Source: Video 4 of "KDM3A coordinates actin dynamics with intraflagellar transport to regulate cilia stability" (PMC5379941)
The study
The authors use CRISPR/Cas9 to make human retinal epithelial cells (hTERT-RPE1) lacking KDM3A, and compare their primary cilia and actin with those of control cells. In this cell line, removing serum promotes cilia and adding serum back induces their resorption.

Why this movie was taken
It follows live cilia under serum-induced resorption. Left panel, labelled RPE1 wt: control cells. Right panel, labelled KDM3A null: cells without KDM3A (which clone is not stated). Green is probably 5HT6-EGFP, a transfected serotonin receptor used as a ciliary marker in the paper's other live imaging; the caption does not name it. Brightness differs between cells, as expected with transfection. The paper's live imaging used a confocal microscope with a 40x dry lens, analysed as maximum-intensity projections. There are 25 frames; no clock is printed, and the interval and the time of serum addition are not given. Scale bar 10 µm.

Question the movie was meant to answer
How do the number and length of cilia change over time under serum in control cells and in cells without KDM3A?

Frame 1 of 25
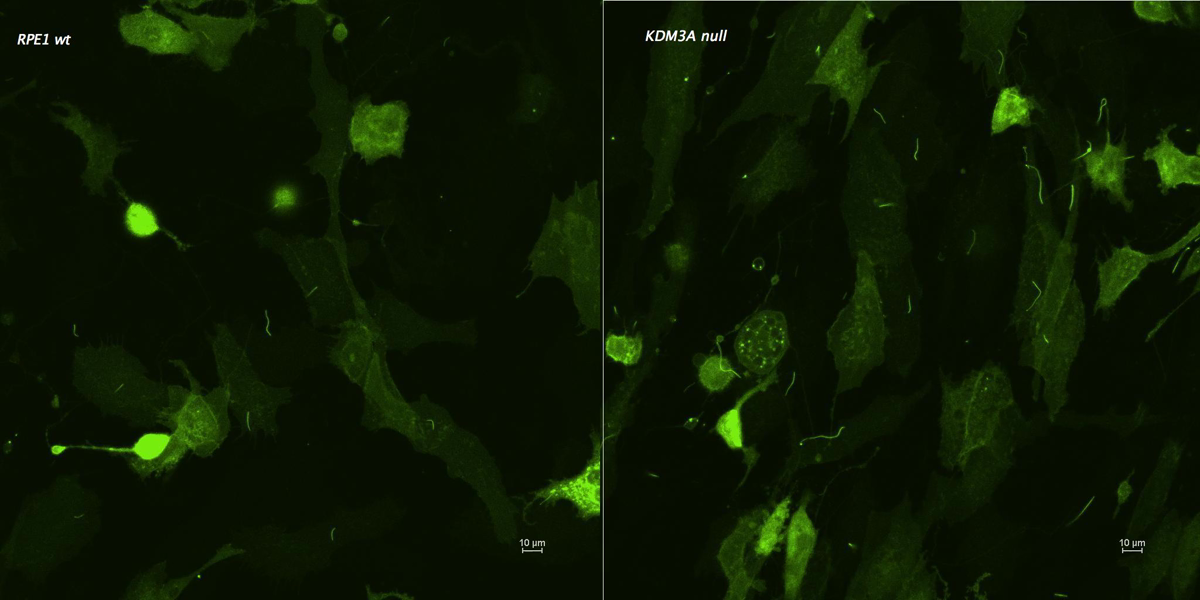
Each ciliated RPE1 cell carries one primary cilium, a membrane-covered microtubule axoneme growing from a basal body derived from the mother centriole. Intraflagellar transport supplies tubulin to the tip, so length reflects the balance between assembly and disassembly. Cells build cilia when serum is withdrawn; in other work, serum return activates Aurora A and HDAC6, which destabilise the axoneme as cells re-enter the cycle. KDM3A removes methyl groups from histone H3 lysine 9, and could influence this balance through gene expression or through actin, which is known to restrain ciliary growth. The experiment asks whether cells lacking it resorb their cilia normally.

Both populations are ciliated now. The receptor, probably 5HT6-EGFP, concentrates in slender rods above a dimmer cell-body signal. Control cilia are sparse and mostly short, roughly 5–10 µm, straight or gently bent. KDM3A-null cells show more cilia, several strikingly long and curved, some approaching 20 µm or more, so a difference exists at the outset. Unequal transfection and cell density could affect the count, and projection shortens tilted cilia. Some very bright, rounded cells are probably overexpressing or stressed. One frame cannot show whether resorption has begun.

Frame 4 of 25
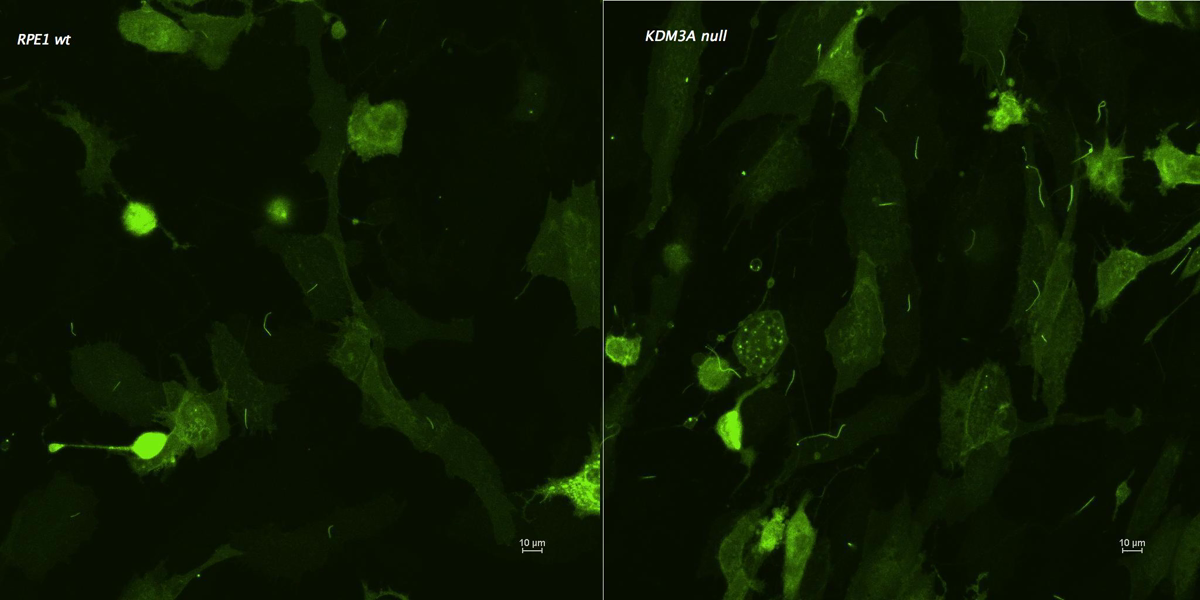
Resorption has not visibly begun: in both populations the recognisable cilia persist without consistent shortening, so axoneme assembly and disassembly still look roughly balanced. The null cells therefore keep their longer cilia because of the starting difference, not because control cilia have been lost. If serum is already present, its signals have not yet produced measurable disassembly; without a clock, that delay cannot be judged.

The cilia are flexible, though. One control cilium changes from a shallow wave to a single bend with little change in length, and a null cilium straightens from a wavy shape into a smooth arc. Primary cilia generally lack the machinery for motile beating, so fluid movement, cell-surface movement or forces at the base probably bend them. Such bending also changes projected length, so small differences are not evidence of resorption.

One bright null cell becomes lumpy and then breaks up into blebs, probably dying by apoptosis. This supports the earlier suspicion of stress in such cells, but one death cannot be attributed to KDM3A loss.

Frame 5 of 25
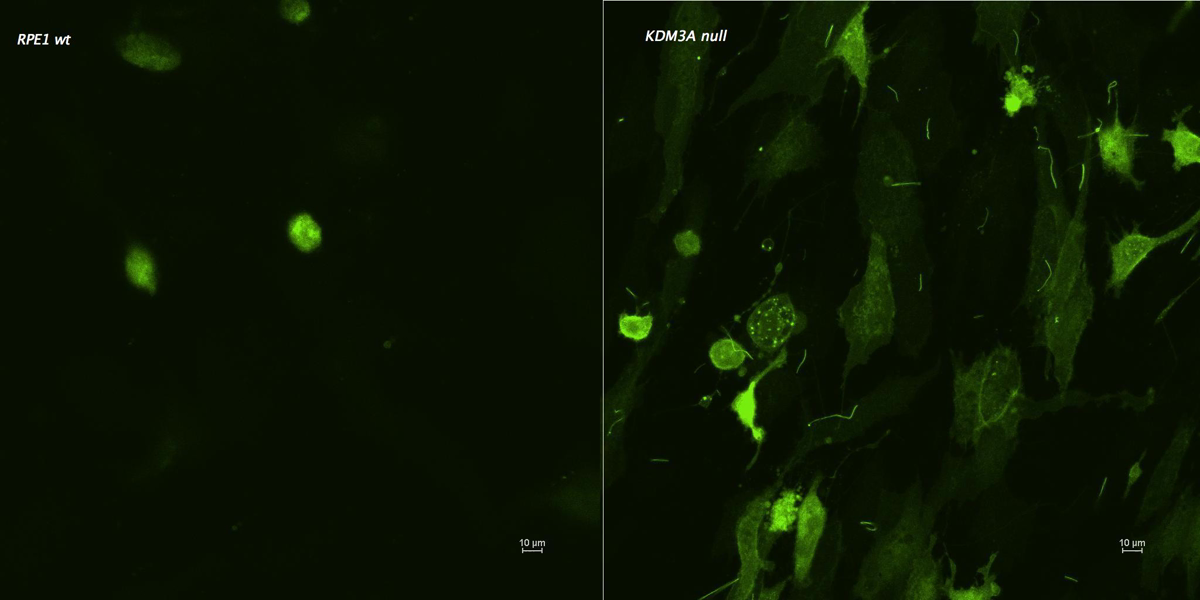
The control cells have probably not resorbed their cilia here. Their flat bodies and cilia disappear together within one frame, whereas disassembly would remove the axoneme and leave the receptor-labelled cell membrane visible. What remains are rounded cells, one of them sharper than before, as expected if the focal plane now lies above the spread layer. Control cilia therefore cannot be scored at this moment, and their absence must not be counted as loss.

The null cells stay visible and keep their cilia, but their whole field jumps by about 11 µm in the same frame. Both fields being disturbed together suggests that the dish was handled, perhaps to add serum, although nothing in the movie reports the addition. The longest null cilium, close to 30 µm, turns from a smooth curve into a more kinked shape at similar length, which fits passive bending of an intact axoneme. A few short null cilia read several micrometres longer than one frame earlier, and a long one near the field's edge loses sight of its hooked end. Tilt or slight refocusing explains such steps better than growth or loss. The blebbing null cell is still fragmented, consistent with continuing death.

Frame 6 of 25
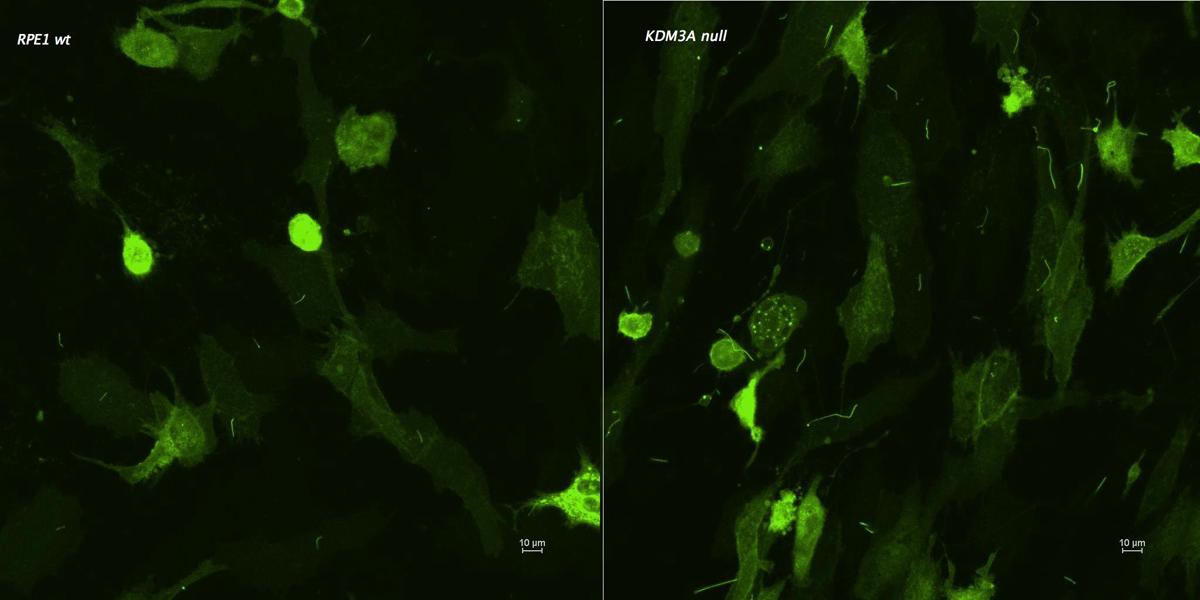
Most control cilia survived the blank frame, but one has probably begun to disassemble. The flat bodies and cilia return together, which confirms a focus loss, since respreading and regrowing axonemes usually takes hours. Most control rods are about 4-10 µm, close to their starting lengths. The longest, however, was about 14 µm before the gap and is now a tapering rod of 5-6 µm with a bright spot at one end. Tilt could foreshorten it, but its neighbours came back unchanged, so this is the first candidate for ciliary loss.

The null cells hold most of their cilia, including the kinked one, still about 30 µm long. One null cilium near the field's edge, about 17 µm before the disturbance, now shows about 11 µm, with its free end blurring away, so tilt may account for part of the change.

The control field has also shifted by about 8 µm, and a bright contracted cell with a long process has gone, so it was probably washed off. That would fit a medium change, and hence serum addition, between frames 4 and 6, but this is an inference. In one very bright control cell, the receptor fills a mesh of internal membranes around dark, rounded spaces, probably nuclei or vacuoles. This fits overexpression, with much of the receptor outside the cilium.

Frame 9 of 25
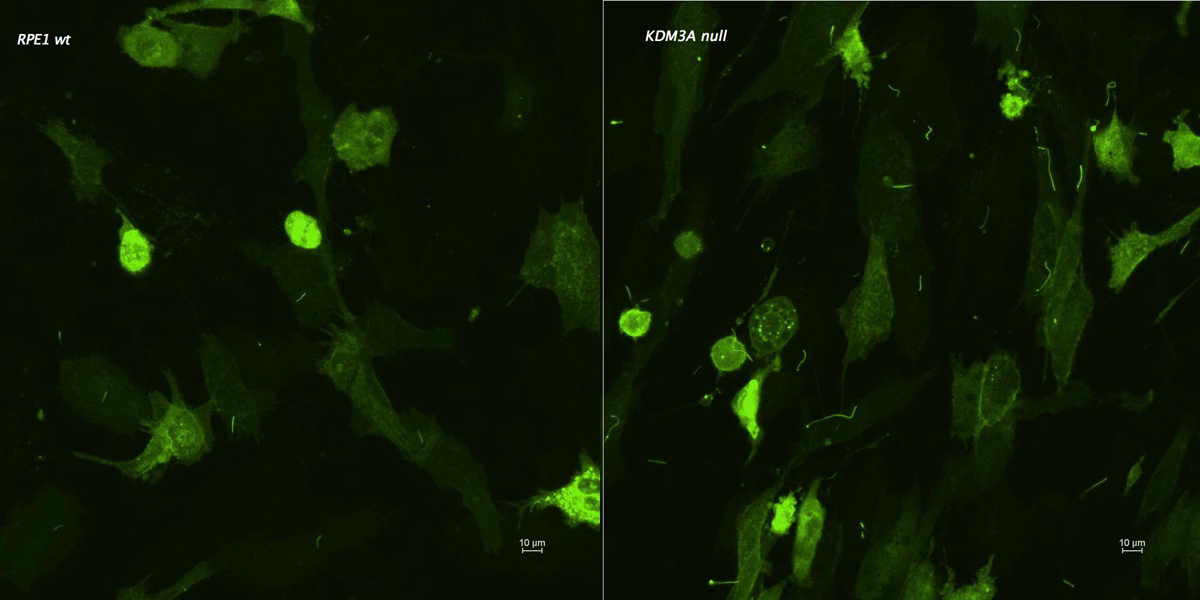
Disassembly of the first control cilium finishes: the rod left after the blank frame, about 5-6 µm, drops to a dot of about 2 µm within one frame and stays a dot. Having been about 14 µm before the gap, it shortened in at least two steps. Gradual shortening followed by abrupt loss, and short membrane stubs left behind, are both known in kidney cells after serum return [PMC6699714], and the dot could be such a stub. A second control cilium starts to go at the end of the interval, as its lower, bent segment dims and about 6 of its 8 µm remain. Another control rod shrinks towards a spot while its far end blurs, which looks more like tilt. The other control rods hold their lengths, so the response is not synchronous.

The null cells keep most of their long cilia, including the kinked one. One null cilium of about 11 µm shortens to about 9 µm, a small loss that could still be tilt. Another folds from a straight rod into a zigzag beside two tiny receptor-labelled dots, perhaps shed membrane. A free rod next to a spiky null cell collapses to a bright blob, so null cilia are not inert.

One bright null cell pulls in its tapered process and blebs, perhaps an early stage of the death seen in its still-fragmented neighbour.

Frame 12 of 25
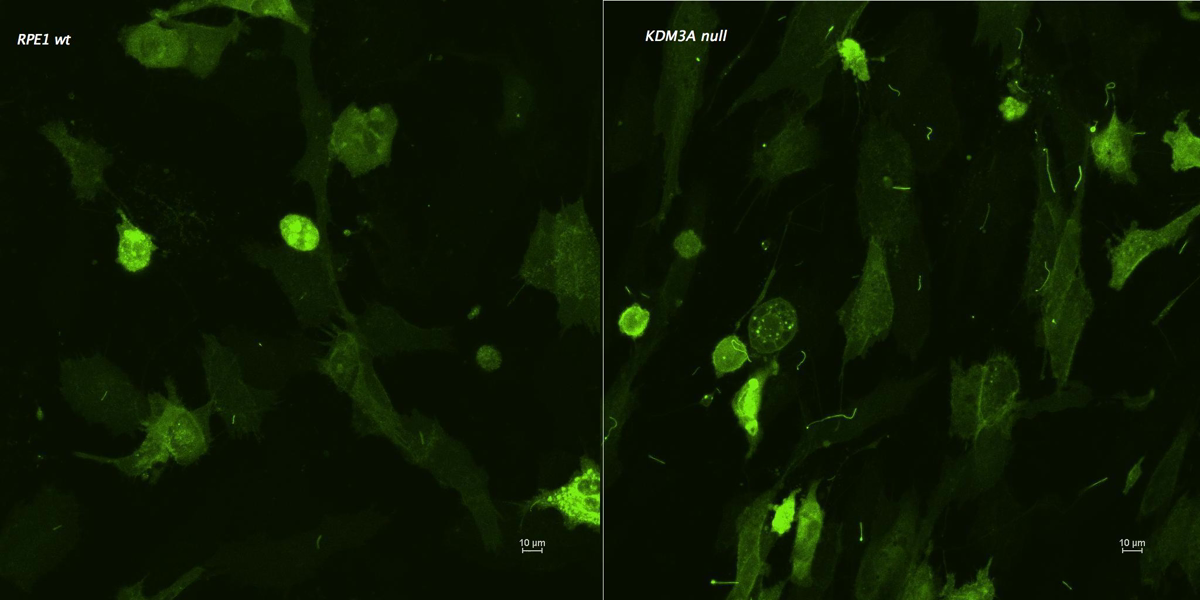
Several control cells now lose their cilia at about the same time, which makes this the clearest spell of disassembly so far. One rod, about 6 µm long, breaks into an upper piece and a lower dot; the piece shrinks until only two faint specks remain. A second falls from about 7 µm to 4 µm and dims, after looking segmented, and a third drops from about 8 µm to under 4 µm. Intermediate lengths and beading argue for real dismantling, with pieces perhaps pinched off, rather than tilt. The receptor marks membrane, so bare axoneme could outlast it. Other control rods keep their lengths, so cells respond individually, probably because they differ in cell-cycle state.

The null cells mostly hold theirs. The kinked cilium stays about 30 µm and the looped one keeps its loop. One edge cilium continues down to 7-8 µm, and a rod above a rounded cell shortens from about 8 to 5 µm. A low-lying cilium, briefly two small spots, returns as a rod of about 8 µm, more likely by reorientation than by growth.

Cell death advances: the fragmented null cell's blebs disperse around a smaller remnant, and the second bright null cell contracts further. A small round body appears abruptly among the control cells, probably a detached cell or fragment that drifted in.

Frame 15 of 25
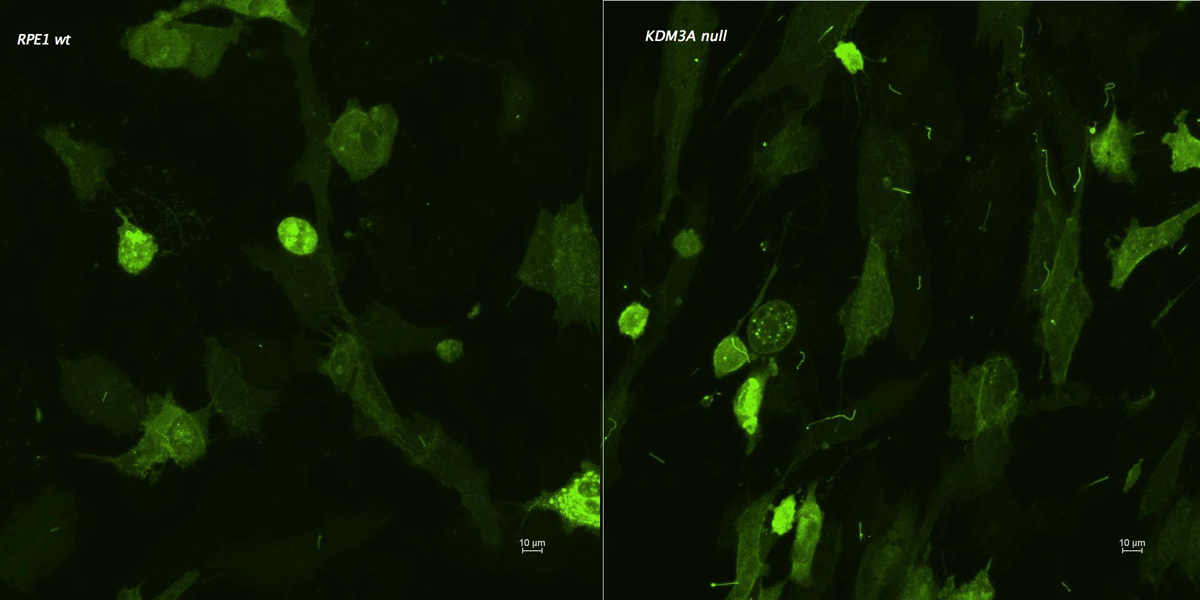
Disassembly of the responding control cilia runs to completion. The rod that had shrunk below 4 µm is gone, the dimming one is reduced to a faint spot, and the one that broke up leaves only a weak speck. Their cell bodies stay spread and labelled, so these are losses of cilia, not of cells or focus. Four other control rods hold about 4-7 µm, and a fifth has slowly shortened from about 5 to 3 µm since the start. Another control cilium is a compact bright spot and could be standing upright, so it should not yet be counted as lost.

The null cells keep their long cilia: the kinked one stays about 30 µm and the looped one keeps its loop. One rod above a rounded null cell does shrink to a dot, so loss is not confined to controls. Both genotypes can lose cilia, but more of the control set is affected.

The null cell that had been blebbing reaches its end. Its compact remnant vanishes within one frame, leaving scattered fragments, so it probably detached and floated away. A curved cilium beside it remains, probably belonging to a dim neighbour.

Among the control cells, the small round body moves roughly 20 µm, mostly in one step, supporting the idea of a loosely attached cell or fragment.

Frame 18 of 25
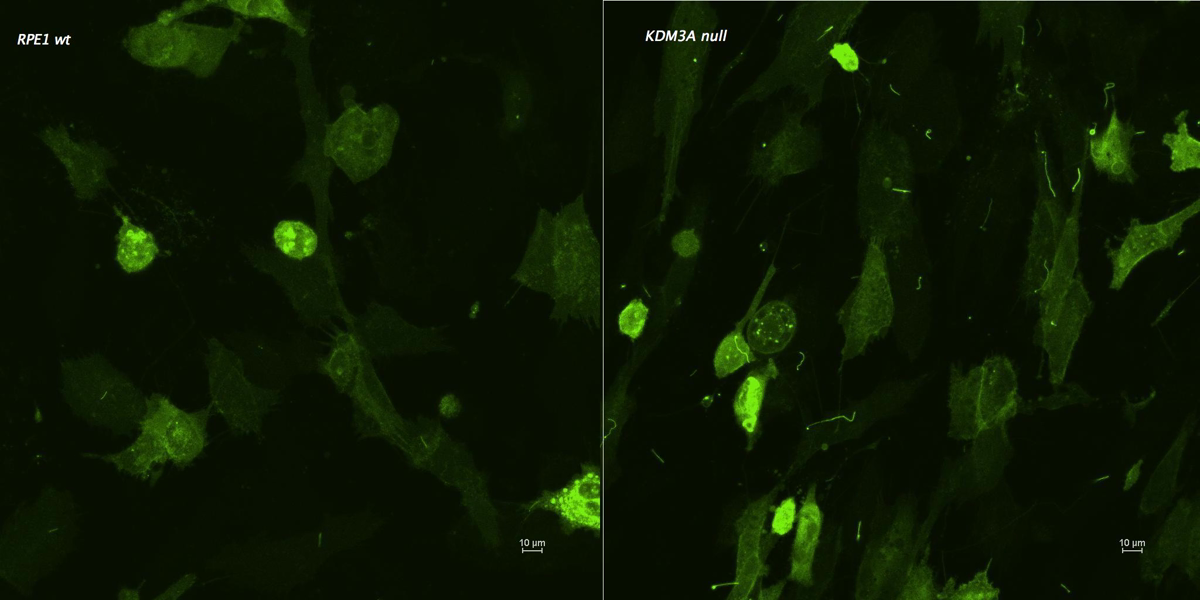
The burst of control disassembly has passed, and the cilia that outlasted it are stable: four control rods hold about 4-7 µm with no trend. One further control cilium keeps creeping down, from about 3 to under 2 µm, which is the slow, graded shortening expected of resorption from the tip. The dot left by the first lost cilium dims and splits into two specks, so it is not regrowing.

Most null cilia also persist, with the kinked one near 30 µm and the paired rods on neighbouring cells barely changed. Two null cilia shorten: the edge one falls from about 7 to 4-5 µm, and a long one loses several micrometres as its far end fades out of focus, so tilt contributes at least there. Several remaining null cilia are becoming more curved without matching loss of length.

A rounded null cell carrying a curved cilium lengthens and sends out a thick tapered process, so it is spreading while still ciliated.

The small round body among the control cells travels roughly 30 µm, mostly in two successive steps, keeping a compact shape, so it is probably carried by fluid rather than crawling. The second dying null cell stays compact, with beaded threads trailing from it. Nearby cilia remain, so cell deterioration and ciliary loss should be scored separately.

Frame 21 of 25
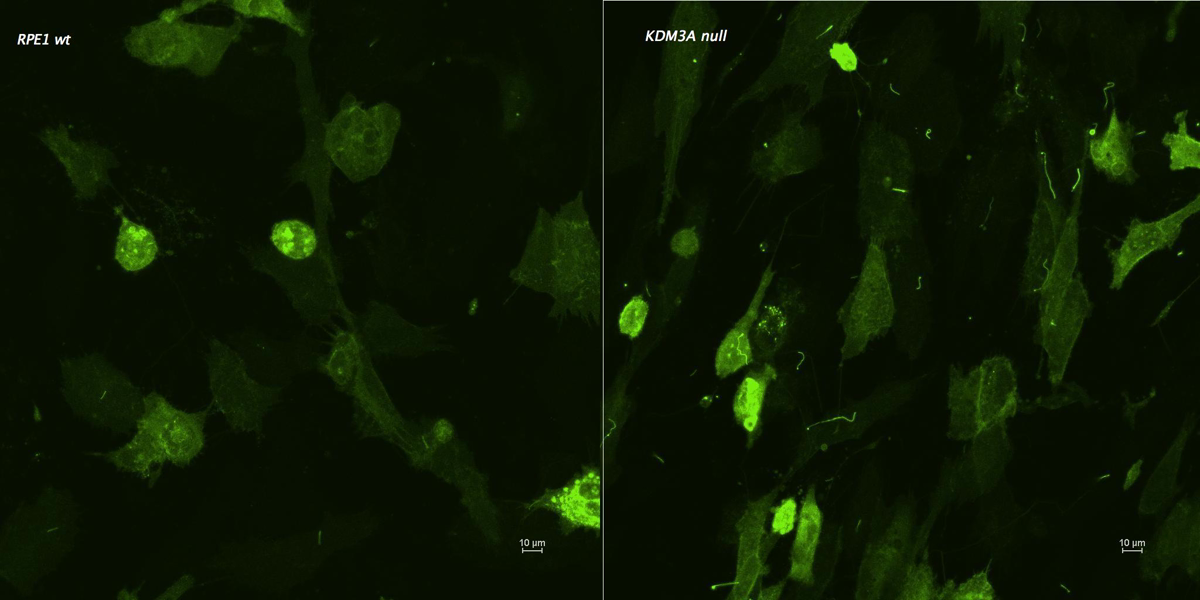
A second null cell probably dies here by lysis. It starts as a swollen sphere about 20-25 µm across, with a thin receptor-labelled rim around bright puncta. One frame later the rim is fainter and incomplete, then it disappears, leaving clustered puncta and a dim round outline, perhaps the nucleus. Rupture of a ballooned plasma membrane would leave such internal debris behind. This differs from the earlier blebbing death, and any link to KDM3A loss is unknown. The tapered cell touching it keeps its cilium, which becomes wavier without clear shortening.

One control cilium that had looked like a bright spot lies down again as a rod of about 4-6 µm. It was therefore upright rather than lost, which shows that a dot alone is weak evidence of resorption. The control cilia that broke up or faded have not come back in the same way, which strengthens the case that they are gone. Four other control rods persist, while the slowly shrinking one is now about 1 µm.

In the null cells, the long cilia persist, the kinked one near 30 µm. A few others shorten: one rod falls from about 9 to 5-7 µm, and the edge cilium is down to about 3 µm.

In the control field, the small round body drifts onto an elongated cell and partly obscures the region around its cilium.

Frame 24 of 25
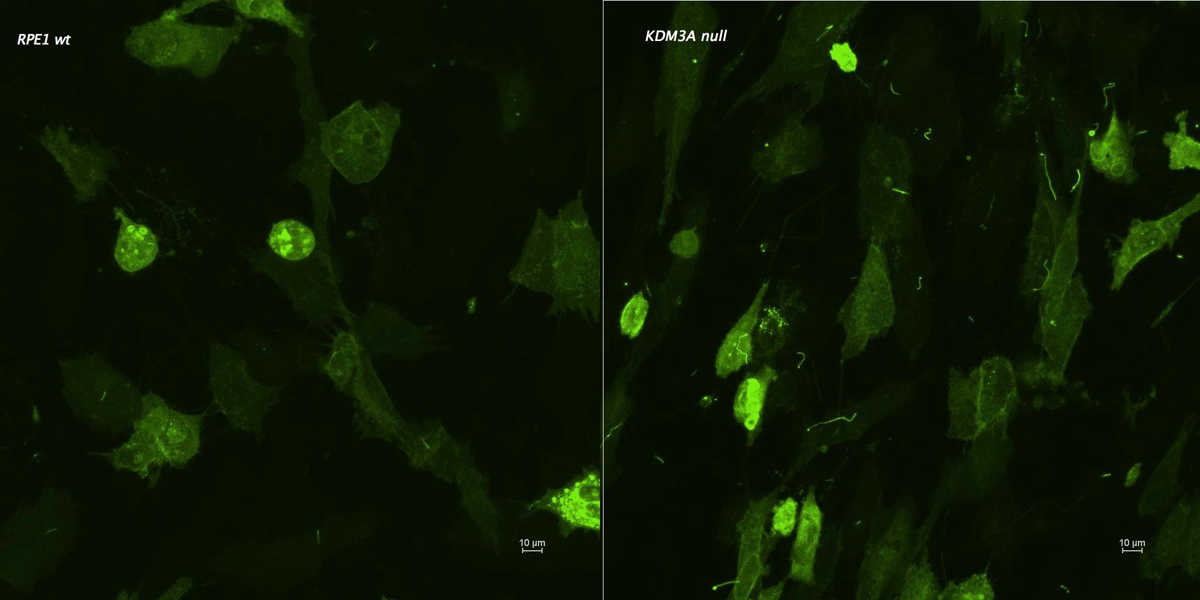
The surviving cilia are stable near the end of the movie. Five control rods hold about 4-7 µm, including the one that had stood upright. Two others remain only as dots, and the three that faded or broke up have not regrown. In the null cells, the kinked cilium stays close to 30 µm and the paired long cilia keep their lengths within the effect of bending. A few null cilia are now short: the edge one, once about 17 µm, holds at 2-3 µm, and two more have dwindled to about 3-6 µm, partly by tilting out of focus. Control cilia have clearly been lost in the larger proportion, though with one field per genotype.

The tapered null cell beside the burst one draws in its process by roughly 7 µm, leaving a fine thread that is probably a retraction fibre, yet its wavy cilium persists. Contraction of the cell body, probably driven by actomyosin, can thus proceed without axoneme loss. The burst cell's puncta remain clustered.

The small round body in the control field did not adhere firmly: it slides along the elongated cell, leaves it and then disappears, exposing that cell's short cilium. Diffuse material passing through the null field is probably drifting debris.

